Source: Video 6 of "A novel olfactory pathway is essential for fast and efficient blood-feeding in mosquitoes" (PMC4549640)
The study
The authors ask whether the stylet, the piercing mouthpart of the female mosquito, has a sense of smell and whether this matters for feeding. As one part of this, they put mosquito odorant receptors into cultured Sf9 insect cells and test them against 16 candidate odorants, some from blood and some not.

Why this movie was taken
It is one of the calcium imaging tests of the receptor AaOr8. The Sf9 cells are transfected with AaOr8 together with the co-receptor AaOrco (the label reads "Or8 trasfected cell") and loaded with the calcium dye Fluo-4 AM, which fluoresces more when calcium rises. The odorant is cyclohexanol, labelled "10-2", presumably 10^-2 M, dissolved in DMSO. Single panel, confocal microscope, shown in false colour; no colour key is given, but the colours probably run from black and purple (low) through blue and green to yellow and red (high). Images were taken every 2 s, up to 100 per recording. No clock or scale bar is given. The odorant label is absent in the first frame and present in the last; whether its appearance marks the exact moment of addition is not stated.

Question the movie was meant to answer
Does calcium in cells carrying AaOr8 change when cyclohexanol is given, and if so in which cells and how?

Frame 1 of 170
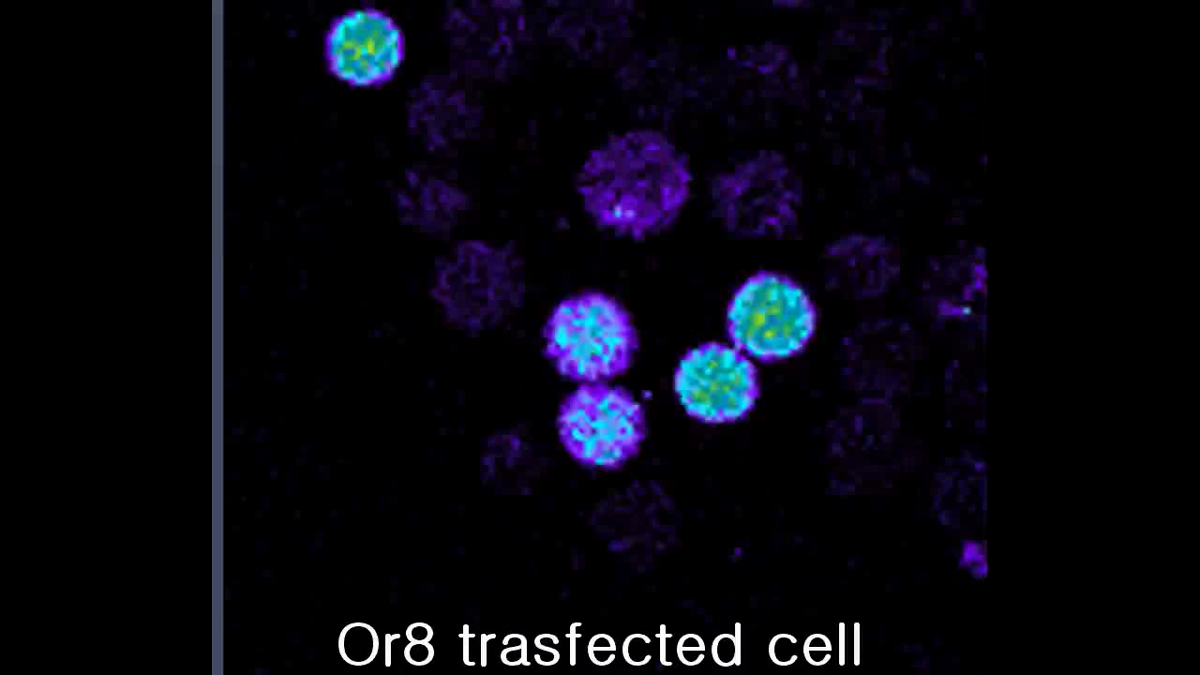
These Sf9 cells, derived from moth ovary, are standing in for mosquito olfactory neurons. A transfected cell should make AaOr8, which binds the odorant, and AaOrco, its co-receptor; in other work, insect receptors of this kind form a heteromeric cation channel in the plasma membrane. Odorant binding would open that channel and let calcium flow from the medium down its steep gradient into the cytosol, where Fluo-4 would brighten. Pumps and exchangers would then restore the resting level. The experiment asks whether cyclohexanol sets off this sequence, and in which cells.

No odorant is labelled yet, so I take this as the baseline. The rounded cells already differ widely: five fluoresce strongly, in two touching pairs plus one isolated cell, while a larger cell is weaker and many neighbours are barely detectable. Resting calcium may really differ, perhaps through spontaneous Orco channel opening or poor health in some cells, but Fluo-4 intensity also depends on dye loading and focal plane. Nothing here marks which cells were transfected, so the bright ones cannot be assumed to carry AaOr8. The informative measure will be each cell's change from its own baseline, and the dim cells have the most room to show a rise.

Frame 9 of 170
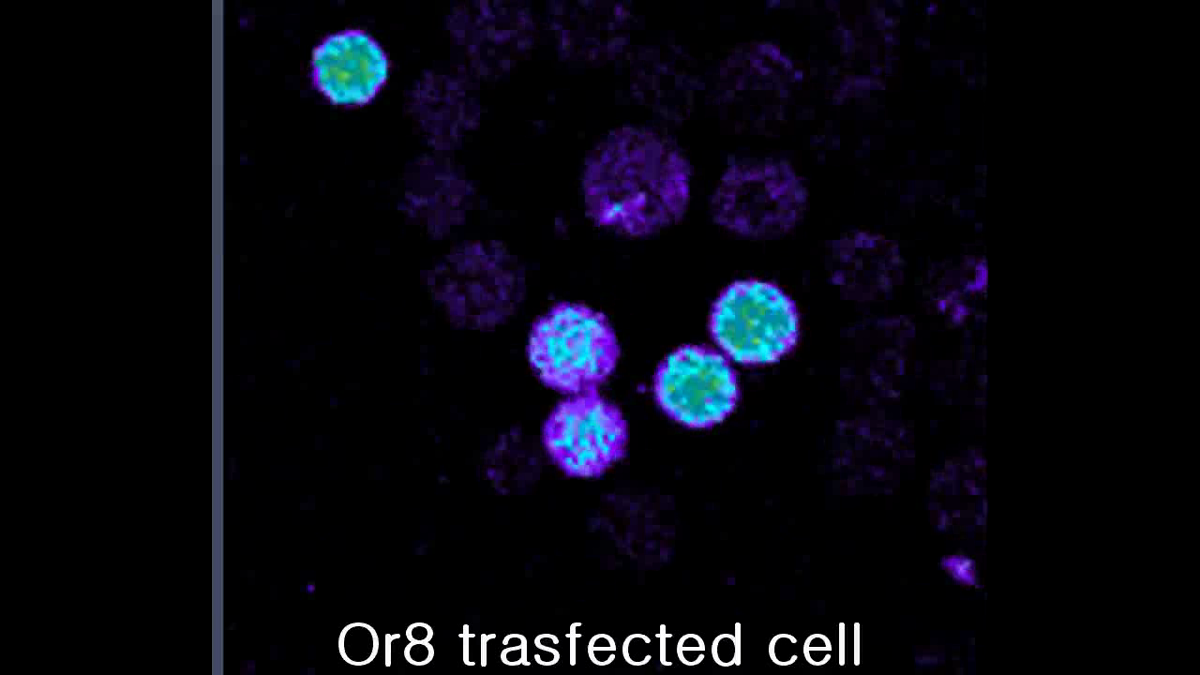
The Sf9 cells are holding their calcium steady. With no odorant labelled, Fluo-4 in each cell stays near its starting level, and the small differences are no larger than frame-to-frame noise. Influx and leak are therefore probably balanced by pumps and exchangers, even in the five bright cells, giving a usable baseline.

What changes is position: the bright cells slide in roughly the same direction, each touching pair staying together, while the larger cell and dim neighbours barely move. The bright cells are thus probably loosely attached and carried by slow flow of the medium, rather than crawling. Weak attachment could mean they are stressed, which would fit high resting calcium, but heavier dye loading remains possible. Because they move, their later signals must be followed cell by cell.

The larger cell keeps a small bright patch near one edge, more likely dye trapped in an organelle than a spreading calcium signal.

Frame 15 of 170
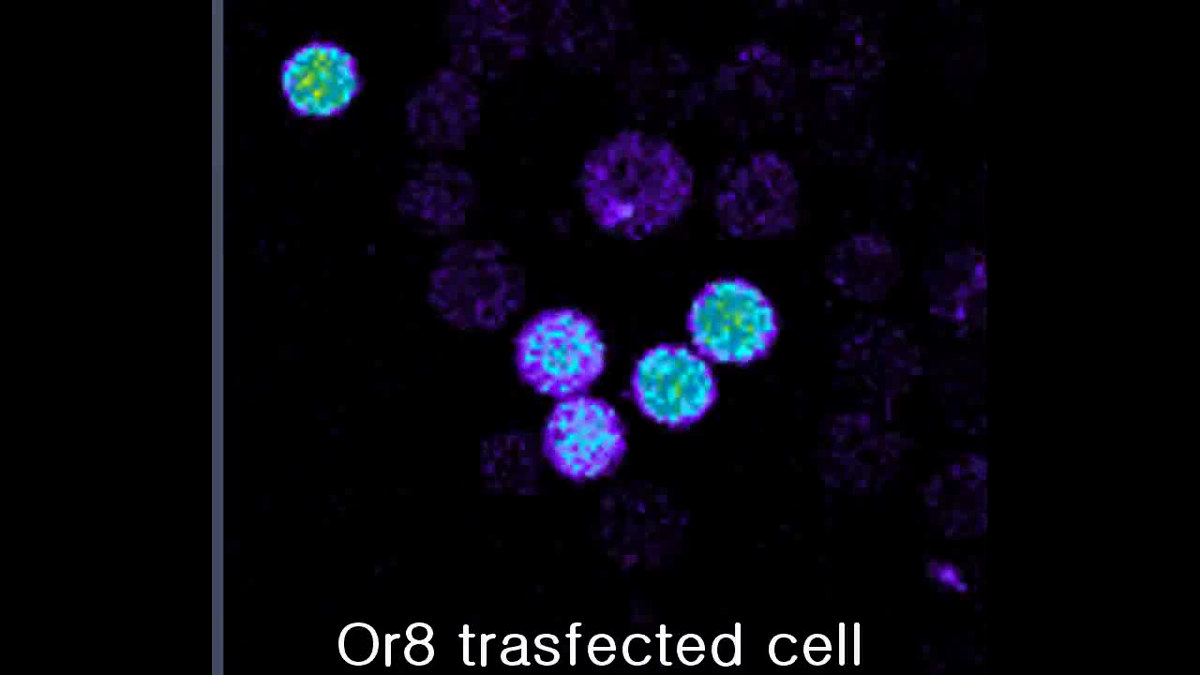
The Sf9 cells are still at rest. With no odorant labelled, neither the bright cells nor their dim neighbours show a sustained Fluo-4 rise, so there is no sign of a widespread channel opening. The isolated cell has gained a few brighter flecks, but it is also the cell travelling farthest, so a small shift in focus could explain this as well as a slight calcium rise.

The bright cells keep drifting, but no longer equally: the brighter pair moves as a unit, while in the other pair one cell slides and its partner hardly moves, so the pair pivots. That partner is probably better anchored, which suggests that attachment varies among bright cells and weakens the idea that all are equally loose or stressed.

The larger cell's bright patch fades, returns as a compact spot and weakens again without spreading. This fits a dye-filled organelle moving through the optical section, though a local calcium fluctuation cannot be excluded.

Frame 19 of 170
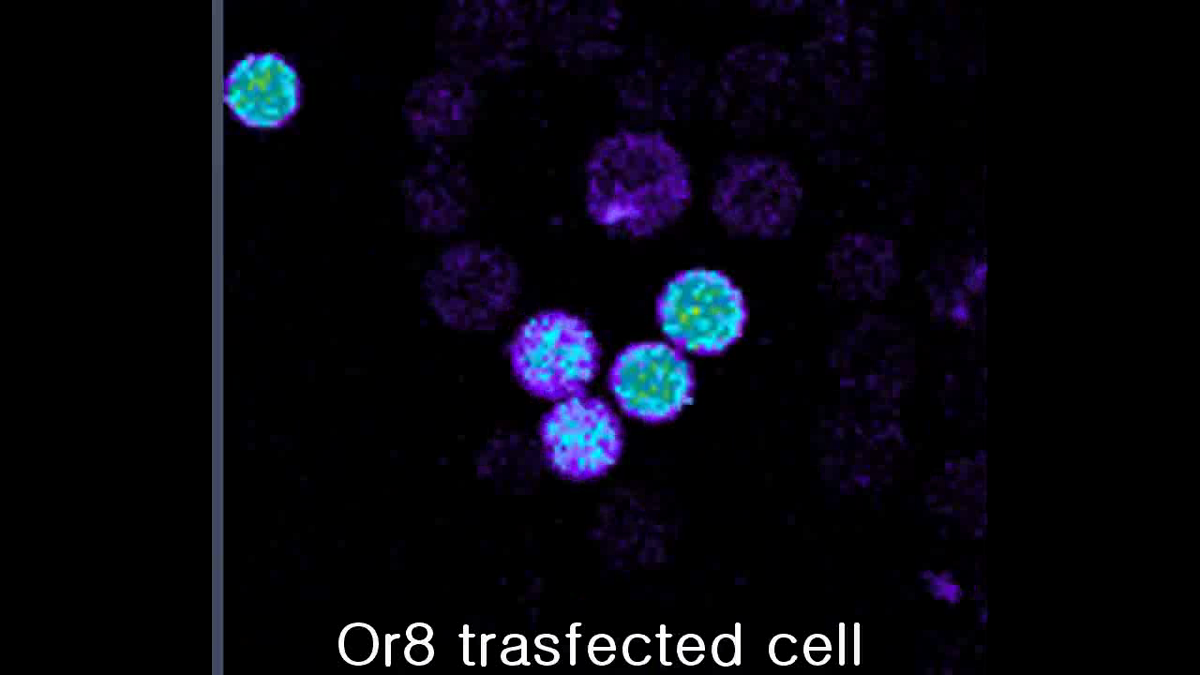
The Sf9 cells remain in the resting state, with no odorant labelled and no sustained Fluo-4 rise in any cell. In the isolated cell, the brighter flecks seen earlier have partly faded. That makes a developing calcium rise less likely and favours a focus shift or noise as the cell moved.

Carriage by the medium now quickens. The isolated cell covers most of its own width in these few frames, roughly four times its starting speed, and the brighter pair has also sped up about threefold. Several cells accelerating together point to a stronger flow, perhaps from solution being added, although nothing labels that moment. The isolated cell travels about twice as far as the brighter pair and has reached the edge of the view, so it will probably be lost before any odorant test. The brighter pair stays in contact and closes in on the other pair, whose better-anchored cell still holds its place.

In the larger cell, the patch changes from a compact spot to a short streak but stays near the same edge, and the rest of the cytoplasm does not brighten. A dye-filled organelle shifting through focus remains the likeliest explanation.

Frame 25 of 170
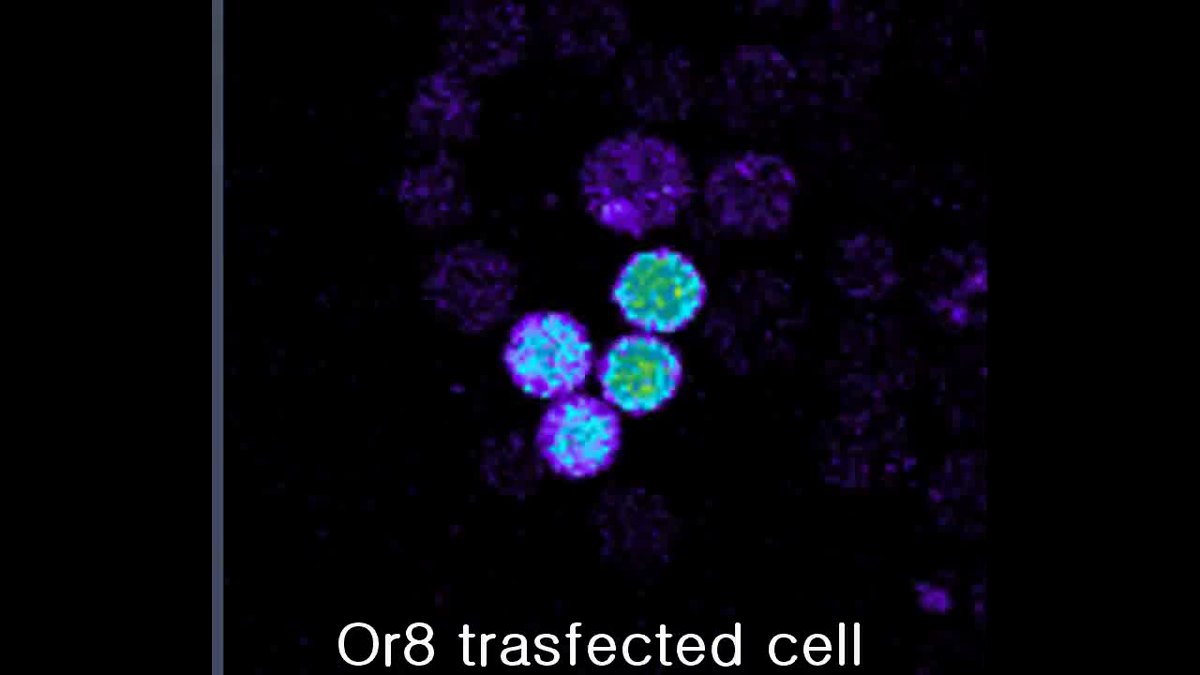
Calcium has probably begun to rise in the brighter pair of Sf9 cells, before any odorant label. By the end of the interval Fluo-4 stands about 10% above the resting level in both cells, more than the roughly 3% variation seen until now, and the other pair may be starting a smaller climb. Odorant may already have arrived ahead of its label, which would fit AaOr8/AaOrco channels opening. The rise also coincides with faster flow and with the cells coming together, so mechanical disturbance or a change of focus could contribute.

The cells are also rearranging. In the brighter pair, the leading cell has almost stopped against, or just short of, the other pair. Its partner keeps moving and swings around it without losing contact. The leading cell is probably blocked by better-anchored neighbours, while the medium still pushes its partner. That the two stay together suggests some cell–cell adhesion, though the flow could also be pressing them together.

The larger cell's patch briefly brightens at the same edge and fades without spreading, again favouring a local source. The isolated cell has left the view without a rise, so four strongly fluorescent cells remain to be tested.

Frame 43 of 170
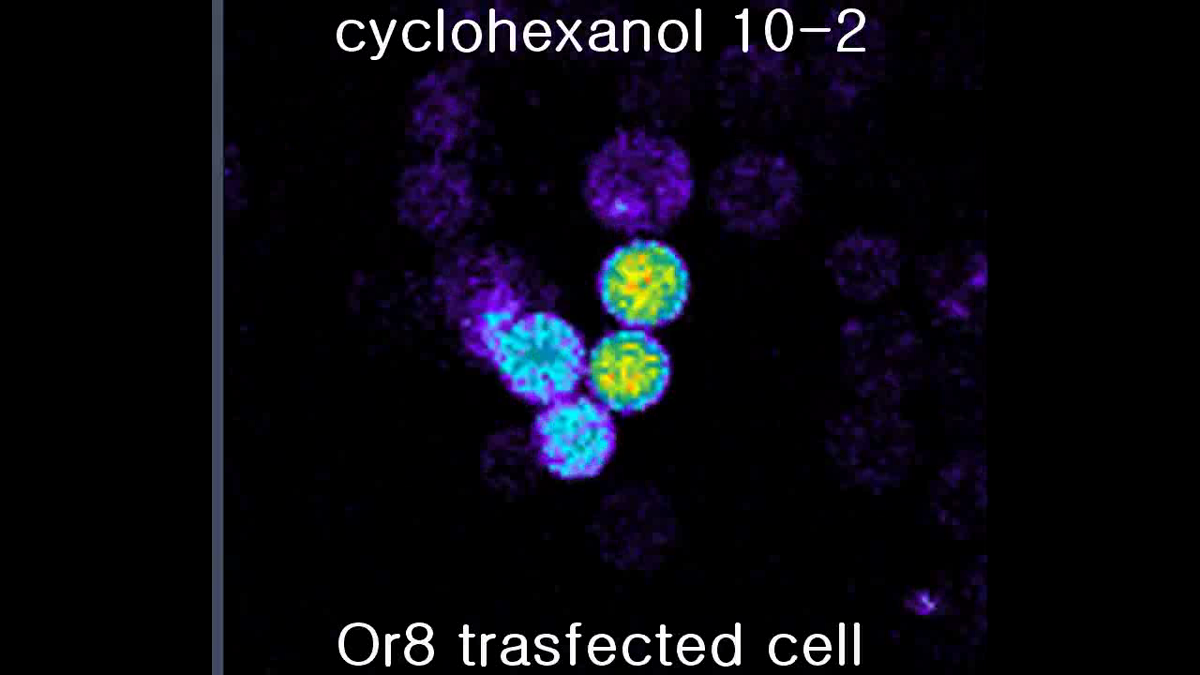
Calcium is rising in all four bright Sf9 cells, and the climb is well under way before cyclohexanol is labelled. The label appears at frame 31; by then more than half of the Fluo-4 gain reached at frame 43 has already taken place. The brighter pair gains most in absolute terms, but relative to their own start three of the four cells rise by roughly 40% on the display scale and the fourth by about a quarter. The cells have nearly stopped moving, so transport through focus is a weaker explanation than before. This fits odorant-opened AaOr8/AaOrco channels admitting calcium faster than pumps remove it, if odorant reached the cells before its label. Otherwise the flow, DMSO or failing calcium control in stressed cells must be considered.

A few dim neighbours and the larger cell also gain slightly and stay up, while others remain level. The response may therefore not be confined to the bright cells, though a small focus shift could do this. The larger cell's spot still flickers without spreading.

One blurred, irregular body drifts across the group, pausing beside the brighter pair, passing over or under the cells and emerging against the other pair. It is probably loose cell material carried by the medium, so its signal is not a calcium response.

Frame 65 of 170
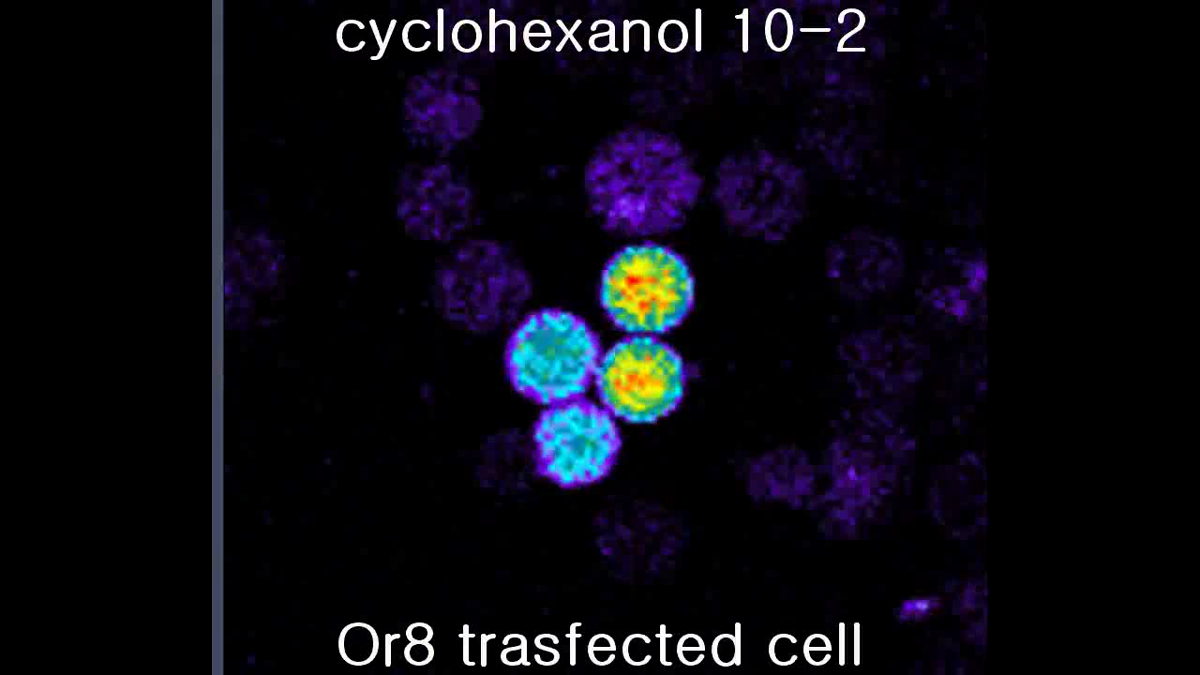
Calcium is still creeping up in all four bright Sf9 cells, with no sign of recovery. Fluo-4 gains about a tenth in both cells of the brighter pair and, in proportion, about as much in both cells of the other pair. Influx therefore probably still slightly exceeds removal by pumps and exchangers, as expected if AaOr8/AaOrco channels stay open while cyclohexanol remains. A slow leak in stressed cells could look the same. Similar proportional gains suggest that the two pairs share one kind of calcium change and differ mainly in starting signal, perhaps because of dye load.

Some dim neighbours edge upward and others stay level, so a general effect of odorant, DMSO or focus is not excluded. The centres of the two touching cells in the brighter pair have moved slightly apart, and all four bright cells look slightly wider, so early swelling may add to the apparent gain.

The blurred body that crossed the group drifts clear of the other pair, sharpens into an irregular, strongly fluorescent shape and leaves the view. That supports loose material, probably a damaged cell, rather than a response. Two dim, touching cells begin to drift in from the opposite side.

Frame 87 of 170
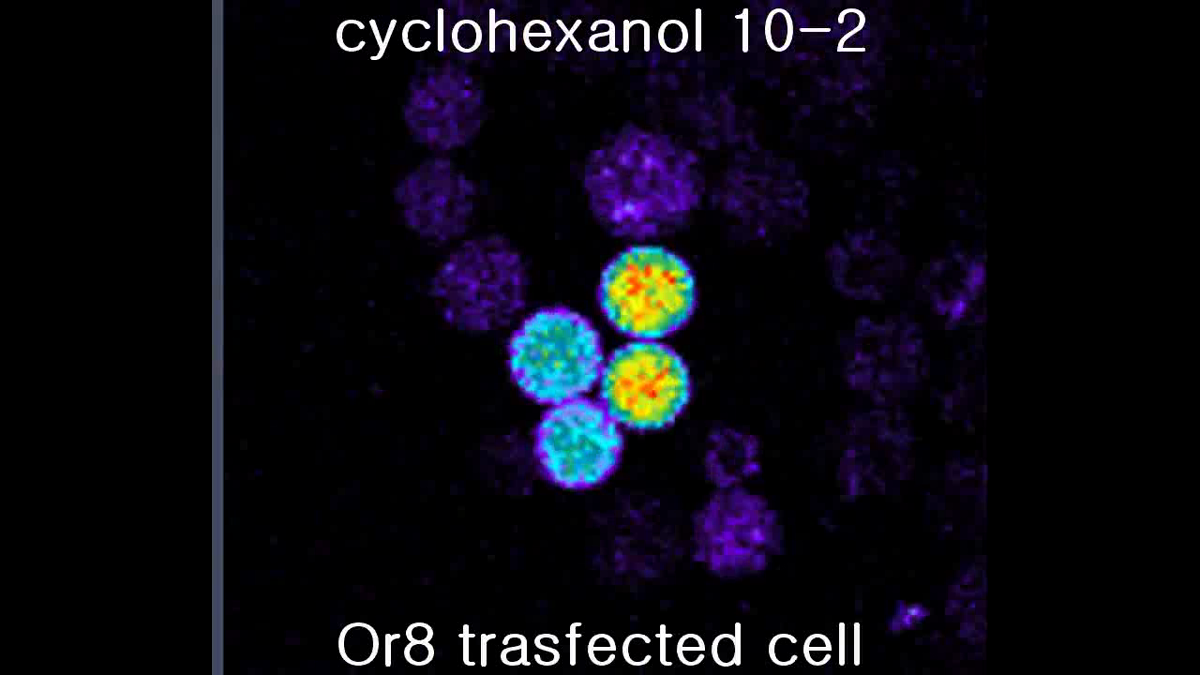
Calcium in the brighter pair of Sf9 cells is nearing a plateau: Fluo-4 gains only about 5% more, with no fall, so influx and removal are probably close to balance at a raised level. AaOr8/AaOrco channels that stay open without strong desensitization would explain this, although a persistent leak remains possible. The other pair has not levelled off and gains about another tenth, so it is now rising faster in proportion. All four cells widen slightly, and the centres of the touching brighter pair are a few per cent further apart than at first contact with the group. Slow swelling is therefore more likely than a focus shift alone.

Several dim neighbours on one side of the bright group, and the larger cell, also brighten slowly, while a few on the other side fade. Weak calcium entry is possible in the first set, but a tilt of the optical section could produce both changes.

The two dim, touching cells that drifted in pivot and settle below the bright group, showing that the medium still moves loose cells. The smaller shows a hollow centre, perhaps a nucleus or vacuole with little dye. The larger shows brief flecks and may be brightening slightly.

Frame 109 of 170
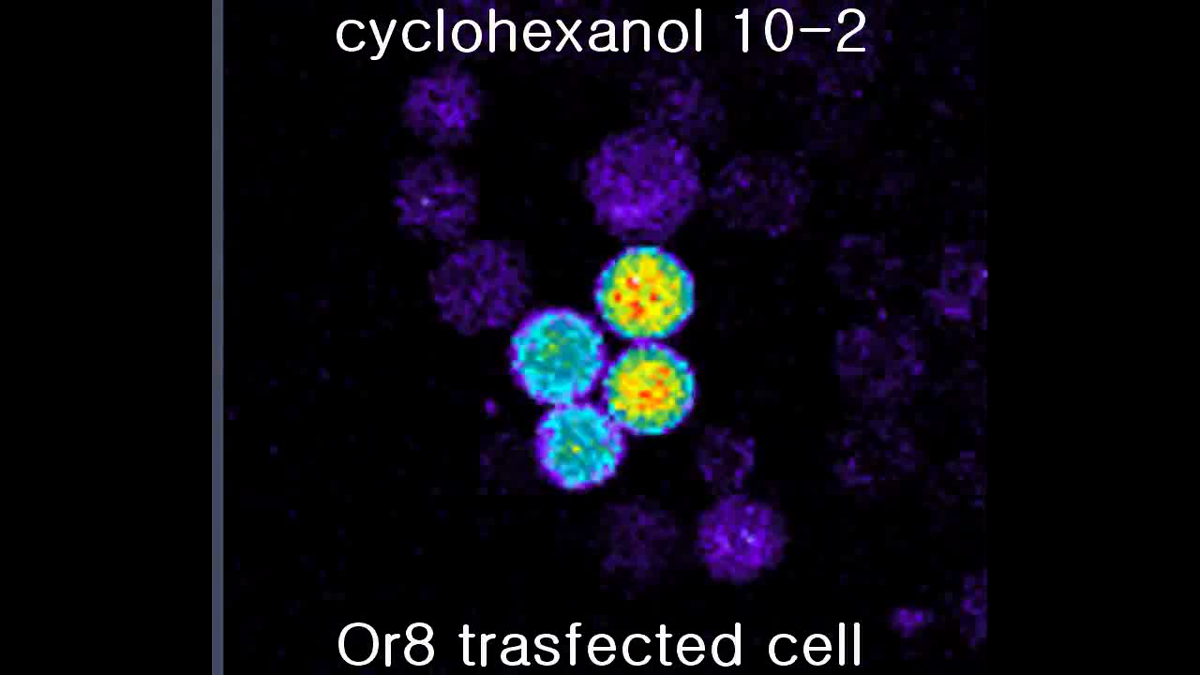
Calcium in the brighter pair of Sf9 cells has now reached a plateau: Fluo-4 stays high across both cores, with almost no further net rise and no recovery. The most intense flecks change place from frame to frame, so they look like noise rather than local calcium release. Sustained influx through AaOr8/AaOrco balanced by pumps and exchangers would explain this, but so would a steady leak, and Fluo-4 nearing saturation could hide a further rise. Without odorant washout, the movie cannot yet show whether these cells can restore resting calcium.

The other pair is still climbing, by about 5–7%, so the two pairs are not in step. Its lower level could reflect fewer working receptors or less dye. The bright cells go on widening even where Fluo-4 has levelled off, so swelling now continues without a matching calcium rise.

Several dim neighbours and the larger cell continue to brighten slowly, and so does the larger of the two cells that drifted in. Their gain is small beside that of the bright cells, yet sizeable against their own weak start, so they cannot be called silent. Weak calcium entry fits, but a gradual focus change could contribute. The larger cell's patch flickers and ends more diffuse, which again favours a dye-filled organelle shifting through focus.

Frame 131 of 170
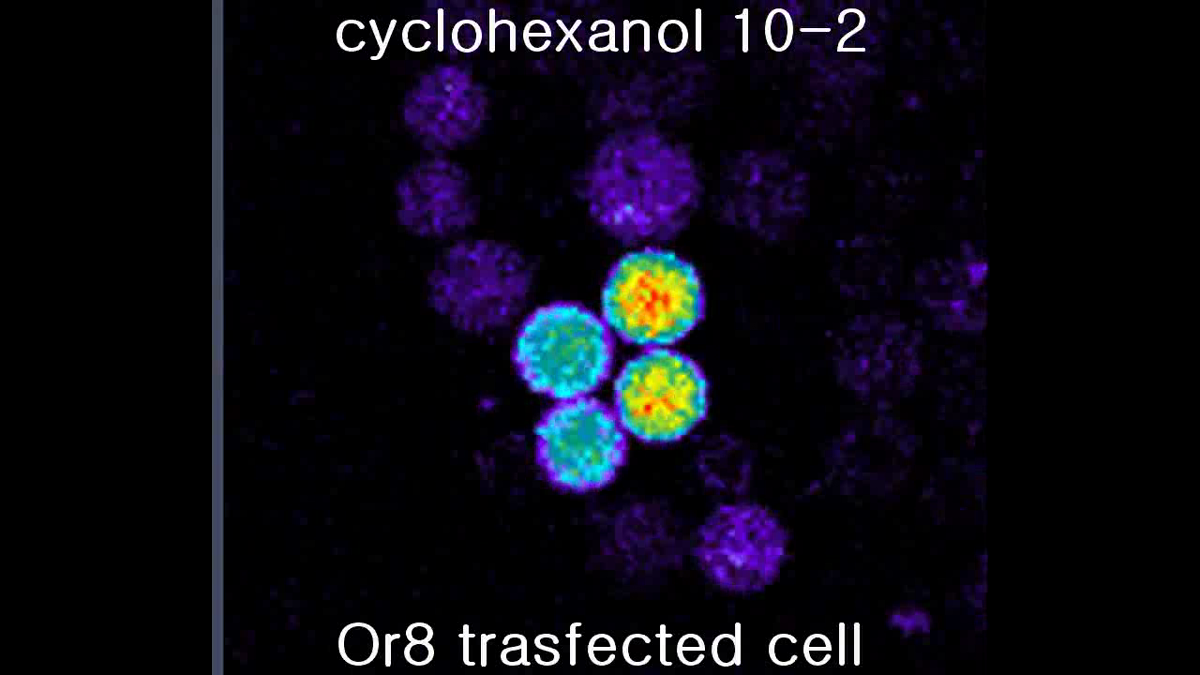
The four bright Sf9 cells hold raised calcium with cyclohexanol still labelled. Fluo-4 is level in the brighter pair and nearly level in the other, and the shifting flecks give no clear net rise or fall. Retained dye and intact round outlines argue against gross membrane rupture, which should let Fluo-4 escape. Sustained AaOr8/AaOrco influx balanced by removal still fits, but so does a slower leak through intact membranes.

The brighter pair pivots. Its cell next to the larger cell stays close to the other pair, while its partner swings away and opens a narrow gap of about a tenth of a cell width. That partner was therefore probably pressed against the other pair rather than firmly attached, and its signal does not depend on that contact. Within the brighter pair the two centres also move slightly further apart while the cells stay close together, as expected if both are still swelling.

Several dim neighbours continue their slow gain, and the larger cell's cytoplasm is also a little brighter than before, though far below the bright cells. Its patch fades and sharpens again near the same edge without spreading, so that spot still looks like a local source separate from the slow change.

